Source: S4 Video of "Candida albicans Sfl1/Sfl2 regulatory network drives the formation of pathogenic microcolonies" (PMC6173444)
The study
The authors grow the fungal pathogen Candida albicans on a plastic flow-chamber slide under continuous liquid flow, and on static plastic and epithelial cell layers. They compare wild-type cells with strains deleted for single transcriptional regulators to test what each contributes to surface growth.

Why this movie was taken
It is one of a series filming wild type and regulator mutants in the same flow assay. Here the strain is Δndt80, a homozygous deletion of the transcriptional regulator gene NDT80. Single-panel darkfield time-lapse; there is no fluorescent marker, and cells scatter light and look bright on black. YPD medium, 37°C, shear 0.8 dynes/cm². Flow runs from right to left. For the first 2 h (attachment phase) the medium carries 1 × 10^6 cells/ml and images are 2 min apart; afterwards (growth phase) the medium is cell-free and images are 15 min apart. The red clock at upper left gives hours (0.03 to 18.50 h). Red scale bar 100 µm.

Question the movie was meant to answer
How do Δndt80 cells behave on the surface under flow, in attachment, cell shape and growth, during the two phases?

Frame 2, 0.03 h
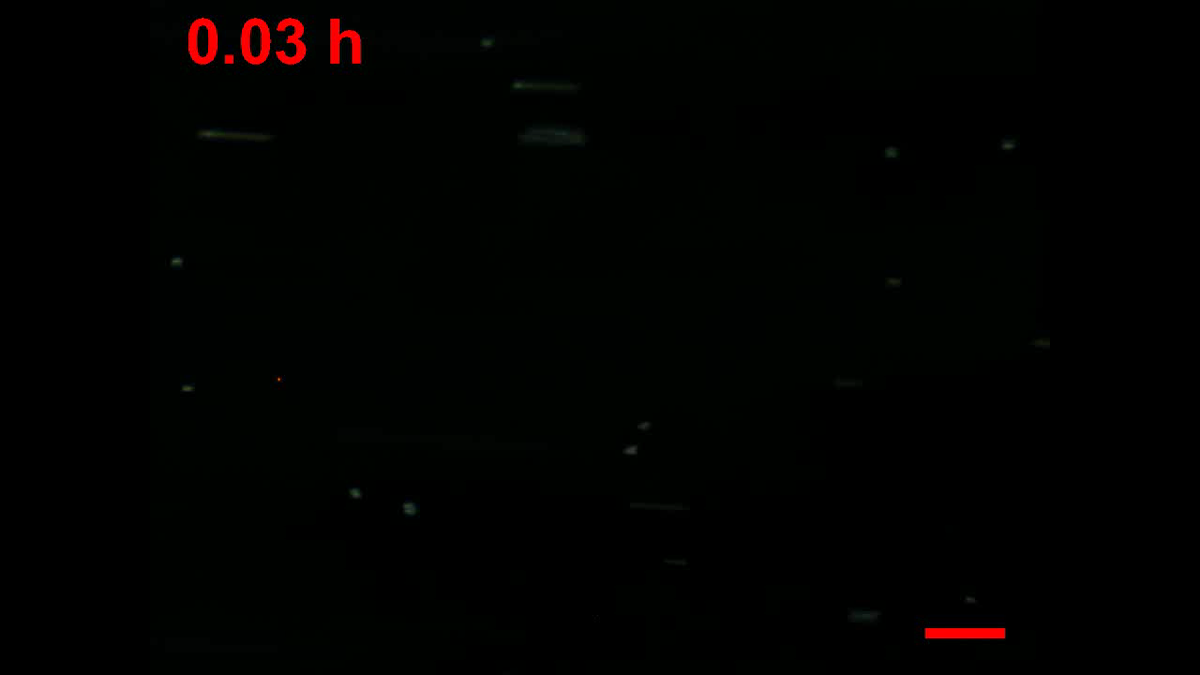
The system is a population of *Candida albicans* yeast carried over plastic by flowing rich medium at 37 °C. To colonise the surface, a cell must make contact, hold on through cell-wall adhesins against the shear, and then multiply in place. In wild-type cells, warmth and nutrients favour a switch to hyphae, whose elongated filaments carry additional adhesins and help build a biofilm. From other work, Ndt80 belongs to the transcriptional network controlling biofilm formation, and its loss impairs hyphal growth and the separation of mother and daughter cells. The experiment asks which steps fail without it: capture from the flow, retention, filamentation or proliferation.

At 0.03 h, the attachment phase has just begun and the surface is almost bare. About a dozen compact, scattered bodies, each about the size of a single yeast or small budding group, are stationary or slow enough to stay sharp. Several other cells are still being swept along the flow axis, drawn into streaks up to roughly 90 µm long during the exposure. No filaments are evident, though at this scale short germ tubes could be missed. One frame cannot show whether the compact cells are firmly bound or only pausing, so adhesion is still untested.

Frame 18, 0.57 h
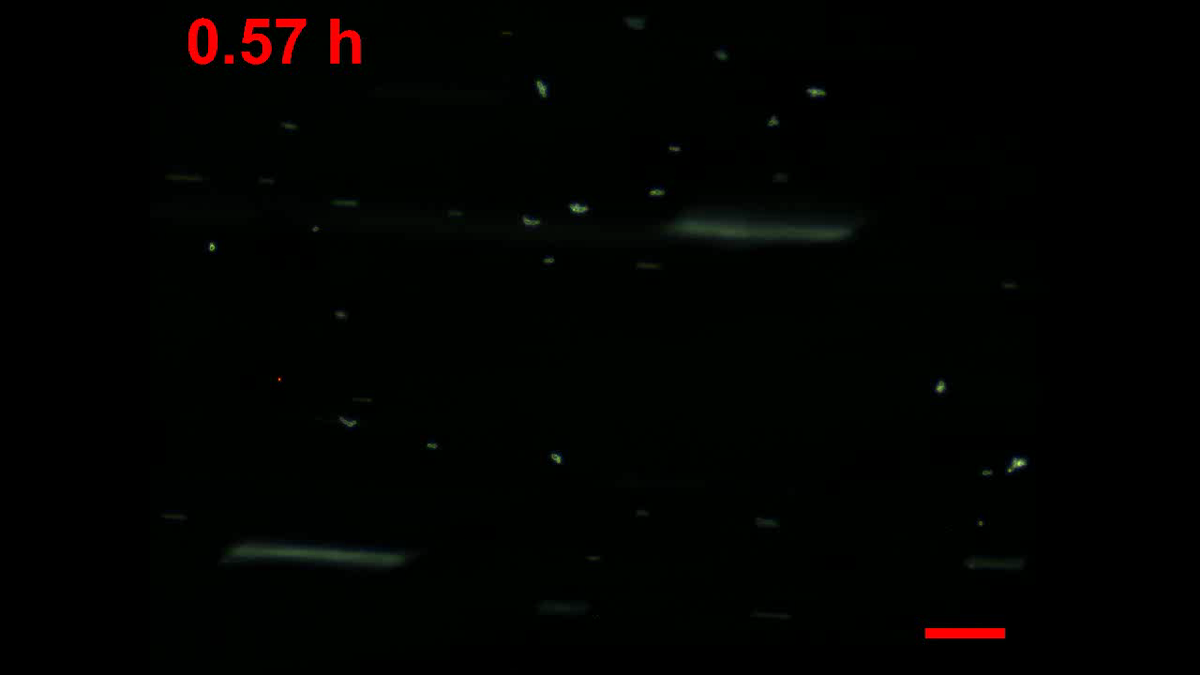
Δndt80 cells are now being captured from the flow and held, so attachment does occur without Ndt80, although retention is incomplete. None of the compact cells at 0.03 h kept its position, so they were pausing or drifting slowly near the plastic, not firmly bound. The first lasting attachments date from about 0.13 to 0.20 h: a lone yeast toward the outlet, a small group and a pair, all still in place at 0.57 h after 22 to 26 min of shear. Others have joined them to make roughly a dozen and a half. The population grows by fresh arrivals; individual bound bodies barely enlarge.

Bonds also fail: the brightest cluster, bound from 0.37 to 0.47 h, is gone by 0.50 h, along with a few smaller bodies. A large clump probably catches more drag than its few adhesive contacts can resist.

Many bound bodies are irregular, 10–25 µm across, suggesting several cells each, and broad streaks show large clumps passing in suspension. This fits incomplete mother–daughter separation, but ordinary aggregation would look the same. No filaments are evident.

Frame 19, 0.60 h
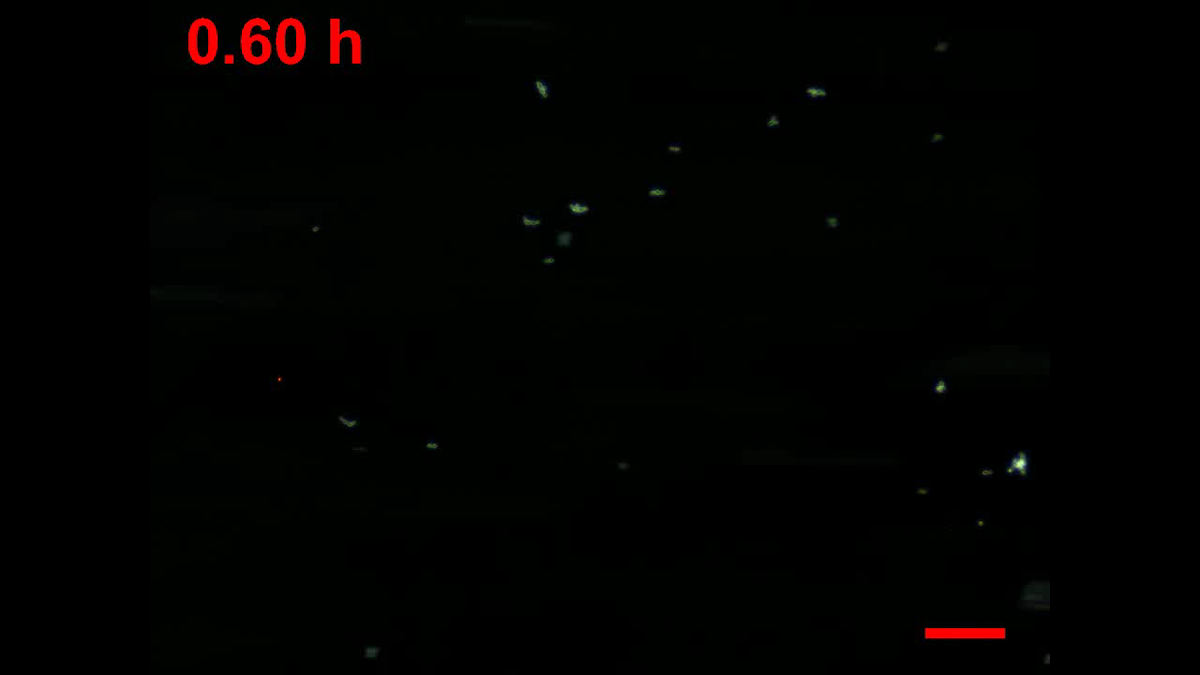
A bound Δndt80 cluster has probably just grown by catching passing cells. In two minutes, the clump at the inlet side of the field gained about two-thirds in projected area, mostly across the flow, and became brighter, while the small cells at its downstream end and a neighbouring pair stayed in place. *Candida* yeast need roughly an hour or more to divide, so budding cannot explain this. Cell–cell adhesion to an arriving cell or small aggregate fits best, though the clump could also have pivoted to expose more cells to the light. If capture is the cause, bound cells are already acting as sticky sites.

Elsewhere, retention is good but incomplete. About fifteen bodies keep their exact positions, while two sharp, compact ones have gone after holding for only 6–8 min, so their grip was probably weak. Several new, fainter or blurred bodies have appeared, but one frame cannot separate lasting attachment from slow transit. The retained bodies show no measurable elongation and no evident filaments.

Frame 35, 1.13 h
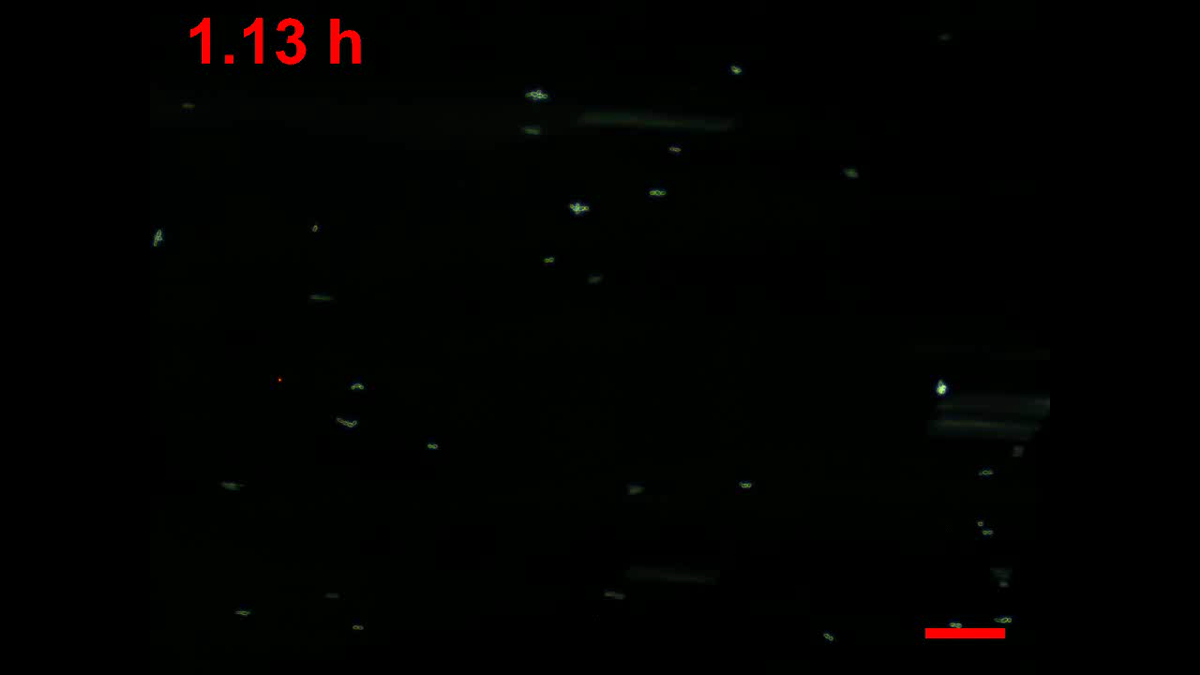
Δndt80 cells are turning over on the plastic, with capture ahead of loss. Ten of the bodies bound at 0.60 h still hold their exact places, and about ten additions have held across several images, such as the cell pair beside a single yeast near the inlet.

Loss falls on multicellular groups as well as small bodies. The large inlet-side cluster returned to its earlier outline by 0.70 h, so it kept its probable catch for only about four minutes, and the whole cluster detached between 0.80 and 0.83 h. At least three others were also lost. Another group, long held across the flow, now lies along it, probably after swinging on a remaining contact. A compact inlet-side group became brighter by 0.90 h and stayed so, consistent with stable cell–cell capture.

The bound bodies are oval cells in pairs, short chains or clumps. Several have begun to grow in place: the lone yeast toward the outlet has gone from about 7 to 9 µm, and some chains are 3–4 µm longer, while one pair is almost unchanged. Such slow, unequal lengthening fits budding better than capture. No hyphae are evident after more than an hour.

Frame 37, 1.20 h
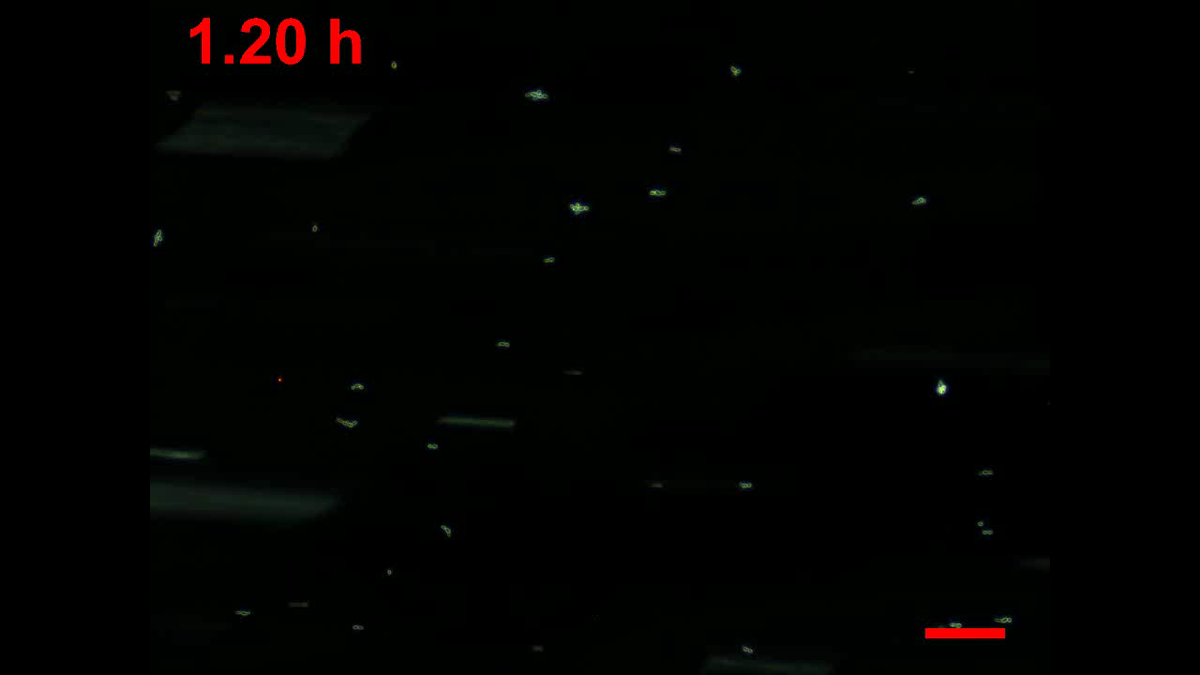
Retention now dominates: over these four minutes, about 20 of 21 sharply resolved Δndt80 bodies hold their places against the shear, including the large multicellular groups. These groups probably have enough adhesive contacts for now, but earlier losses show that such holds can still fail. Detachment is limited to one small body at the inlet side, which was still in place at 1.17 h and gone by 1.20 h. A similar body now lies downstream of it, perhaps the same one re-caught but just as plausibly a new arrival.

Capture also continues. A bent group of a few cells arrived by 1.17 h and has kept its place and orientation since. Four or so other sharp arrivals, including single yeast, are too recent to count as bound. The blurred bodies seen at 1.13 h have all gone, so they were passing near the plastic.

The retained cells show no measurable growth or evident hyphae; four minutes is too short to test budding.

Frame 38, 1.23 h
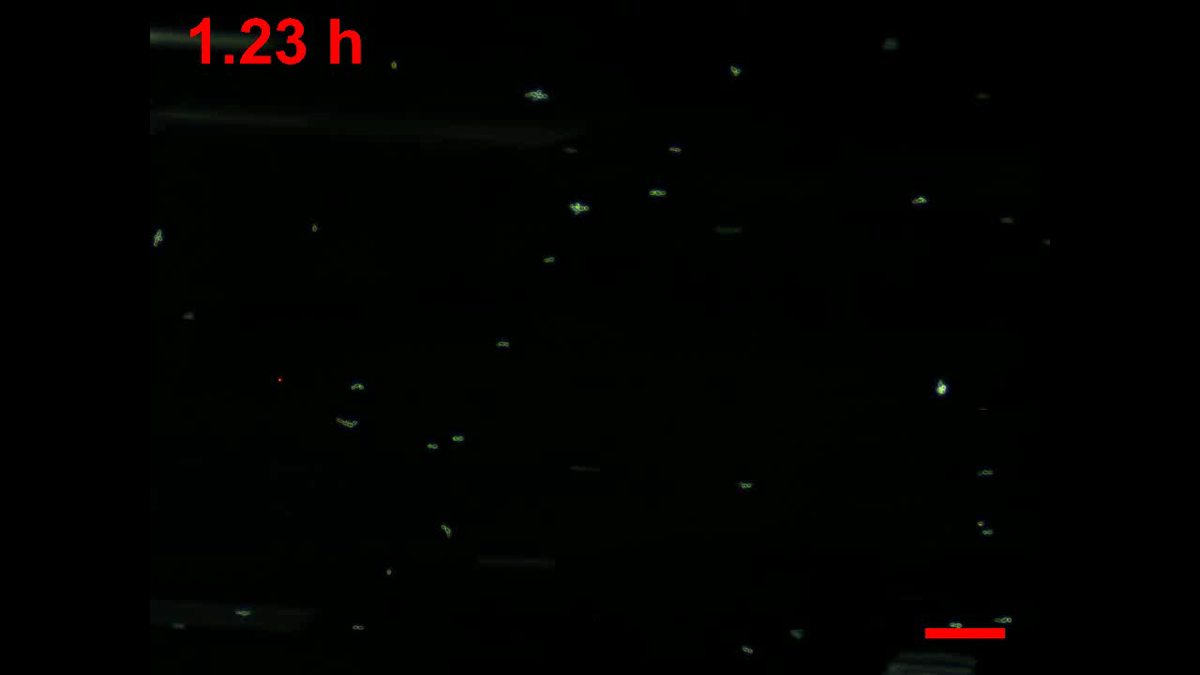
Retention of Δndt80 cells is complete over these two minutes: all 26 or so sharply resolved bodies, from single yeast to multicellular clumps, hold their places against the shear. They include the handful of arrivals that were too recent to count as bound at 1.20 h, so those cells have now made contacts that last at least one further interval. Two minutes without loss does not show that the bonds have matured, since groups held for longer have detached before.

Capture adds one sharp candidate, a cell pair about 30 µm upstream of a resident pair. The gap and the absence of any such body at 1.20 h mean it came from the flow, not from budding, and it touches the plastic without touching its neighbour. Its hold is untested. The faint, blurred bodies of 1.20 h have gone and others have replaced them, so most near-surface cells still pass without sticking.

The chains and pairs keep their outlines, with no evident hyphae.

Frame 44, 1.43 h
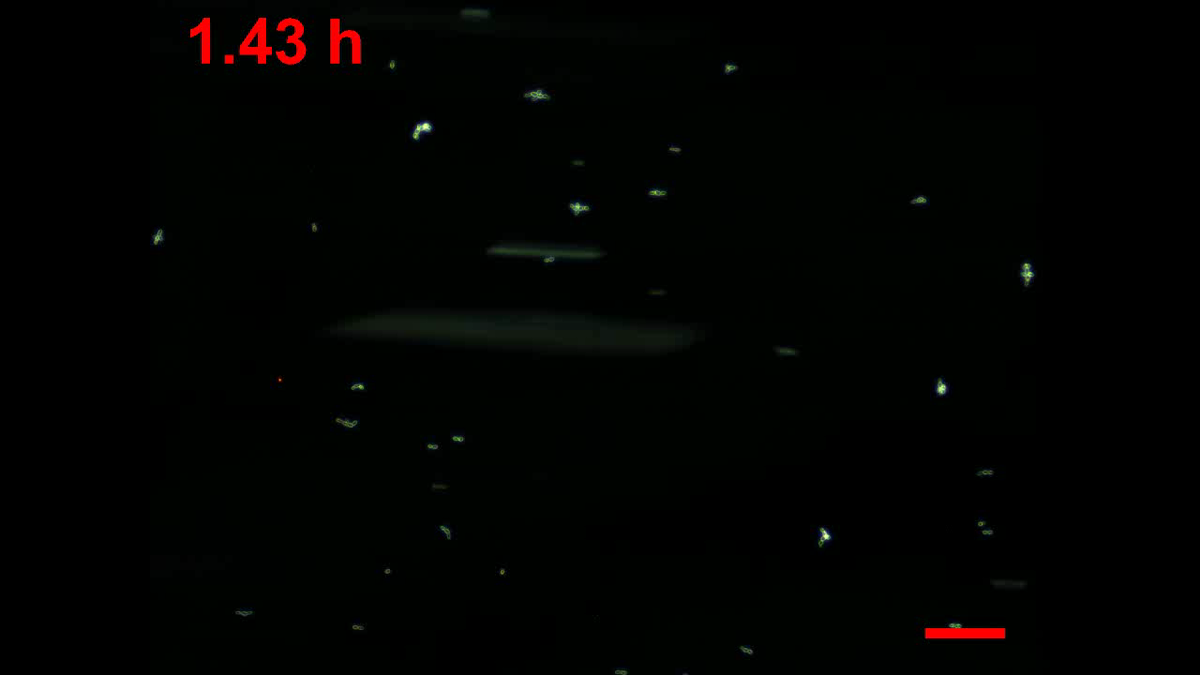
Δndt80 cells are now colonising the plastic partly as pre-assembled clumps, which add several cells in a single capture. Two bright groups, each about 25 µm across, landed by 1.27 h and 1.33 h and have held their shape and place since. A third, at the inlet edge, appears only at 1.43 h, so its hold is untested. They arrived whole, so their cells joined in suspension, either by incomplete separation or by aggregation. One single yeast has also stayed since 1.37 h, while other sharp bodies stopped for just one image.

Retention is again incomplete: about 24 of 27 residents remain. A small cell group was lost by 1.27 h, and a pair and a short chain between 1.40 and 1.43 h. The pair untested at 1.23 h has held for 12 min. One group near the top edge of the flow has shifted 5–10 µm and changed outline, probably pivoting on its remaining contacts.

The gain in number comes from capture, but residents are also enlarging slowly: the lone yeast bound since 0.13 h is now about 11 µm long, as expected if a bud is forming. No hyphae are evident.

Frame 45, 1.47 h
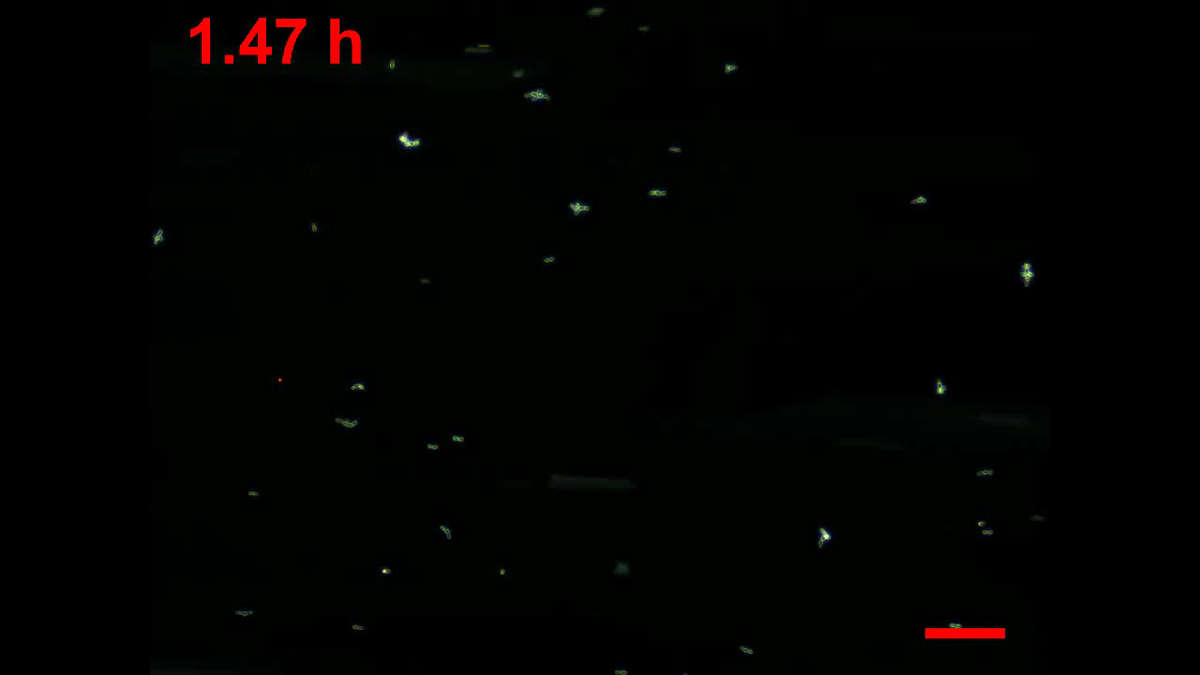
A bound Δndt80 clump has given way to the shear without leaving the plastic. The bright multicellular group across the flow on the outlet side has swung: its dense cell mass moved about 30 µm, mainly downstream, while the thin end of its chain shifted only 5–10 µm. This fits anchorage by a few contacts near that end, with drag pivoting the rest and cell–cell links strong enough to keep the group together. Two minutes also leaves time for brief release, rolling and re-capture. Either way, its hold is weak.

The other 28 or so residents stay in place, including the clump that had just landed at the inlet edge. One smaller inlet-side clump looks narrower and dimmer, from reorientation or perhaps loss of a cell. Capture adds at most one small, fairly sharp body near the outlet, still untested; the blurred bodies have been replaced by others, so they were passing.

No hyphae or clear growth are evident.

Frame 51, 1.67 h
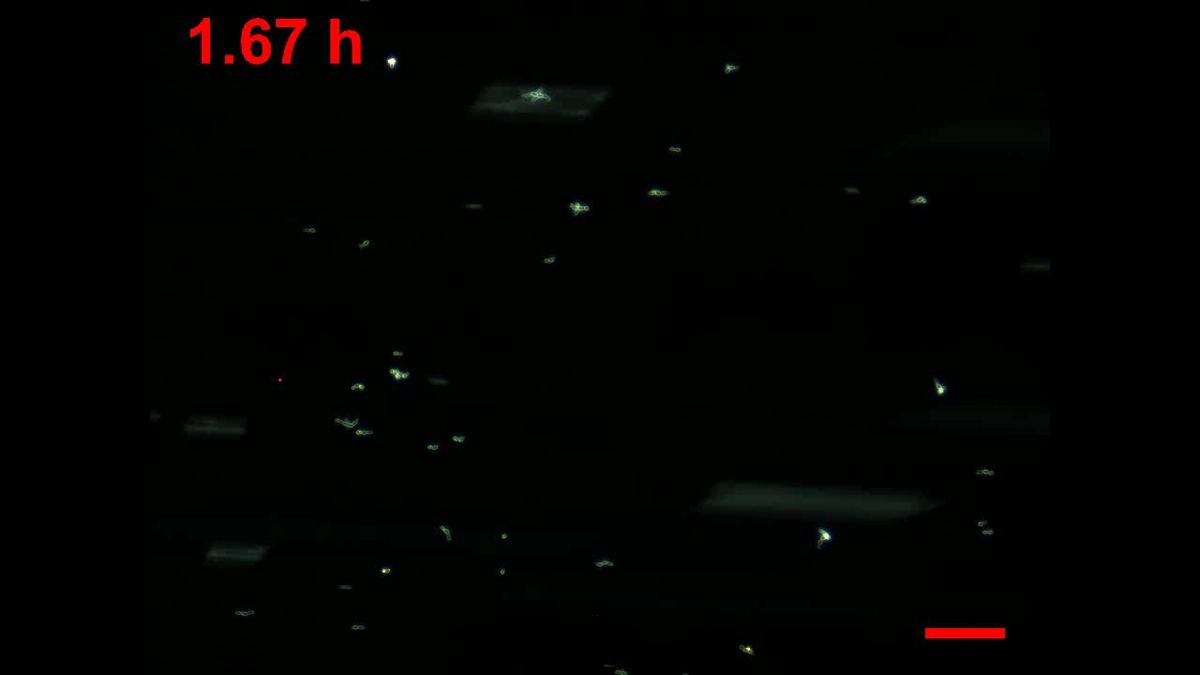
Large Δndt80 clumps are failing while most small groups hold. Three bright multicellular groups vanished together between 1.50 and 1.53 h, including the clump that landed at the inlet edge at 1.43 h and the one that swung on its contacts at 1.47 h, bearing out that its hold was weak. Greater drag on few anchors fits, although simultaneous loss at distant sites suggests a brief surge in flow. A pair had also gone by 1.60 h. Most residents remain, including several clumps, so size alone does not decide.

Single captures partly offset the losses: pairs or short chains arriving at 1.50, 1.53 and 1.63 h have stayed. By 1.60 h a lone yeast near the upper flow edge became a bright compact body and remained so, probably by catching cells, far too fast for budding. A bright clump stopped at 1.60 h but was gone by 1.63 h; another lies nearby, untested.

Budding is now visible in residents. The lone yeast bound since 0.13 h has become a two-cell chain about 12 µm long and swung to lie along the flow, a yeast near the inlet carries a bud, and an older outlet-side chain has put out a new arm. The new segments are short, jointed cells; no hyphae are evident.

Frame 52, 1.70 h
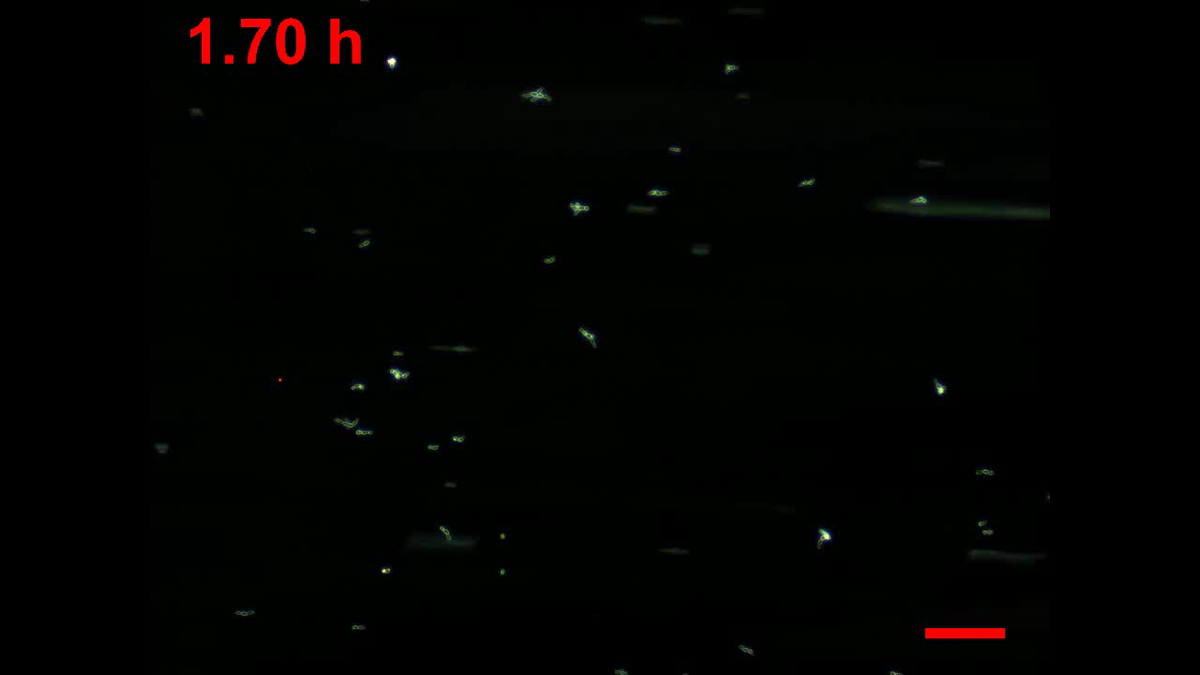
Δndt80 cells return to complete retention over these two minutes: all of the roughly 30 established bodies keep their places against the shear. All the bright multicellular clumps stay, including the one untested at 1.67 h, so the conditions that removed three groups together have not recurred. A short chain that lay along the flow on the lower flow side at 1.67 h has gone, but it had stopped for only that one image, so it was a contact that never became a proven attachment.

Capture adds two sharp candidates, an oblique chain about 30 µm long in mid-field and a shorter chain nearer the inlet, with perhaps a third at the field edge. The two chains landed on bare plastic away from residents, so they came from the flow as multicellular units; their holds are untested.

One bound group near the lower flow edge has lost its bright spot while staying in place, so a raised cell probably lay down or detached. No hyphae or measurable growth are evident over so short a time.

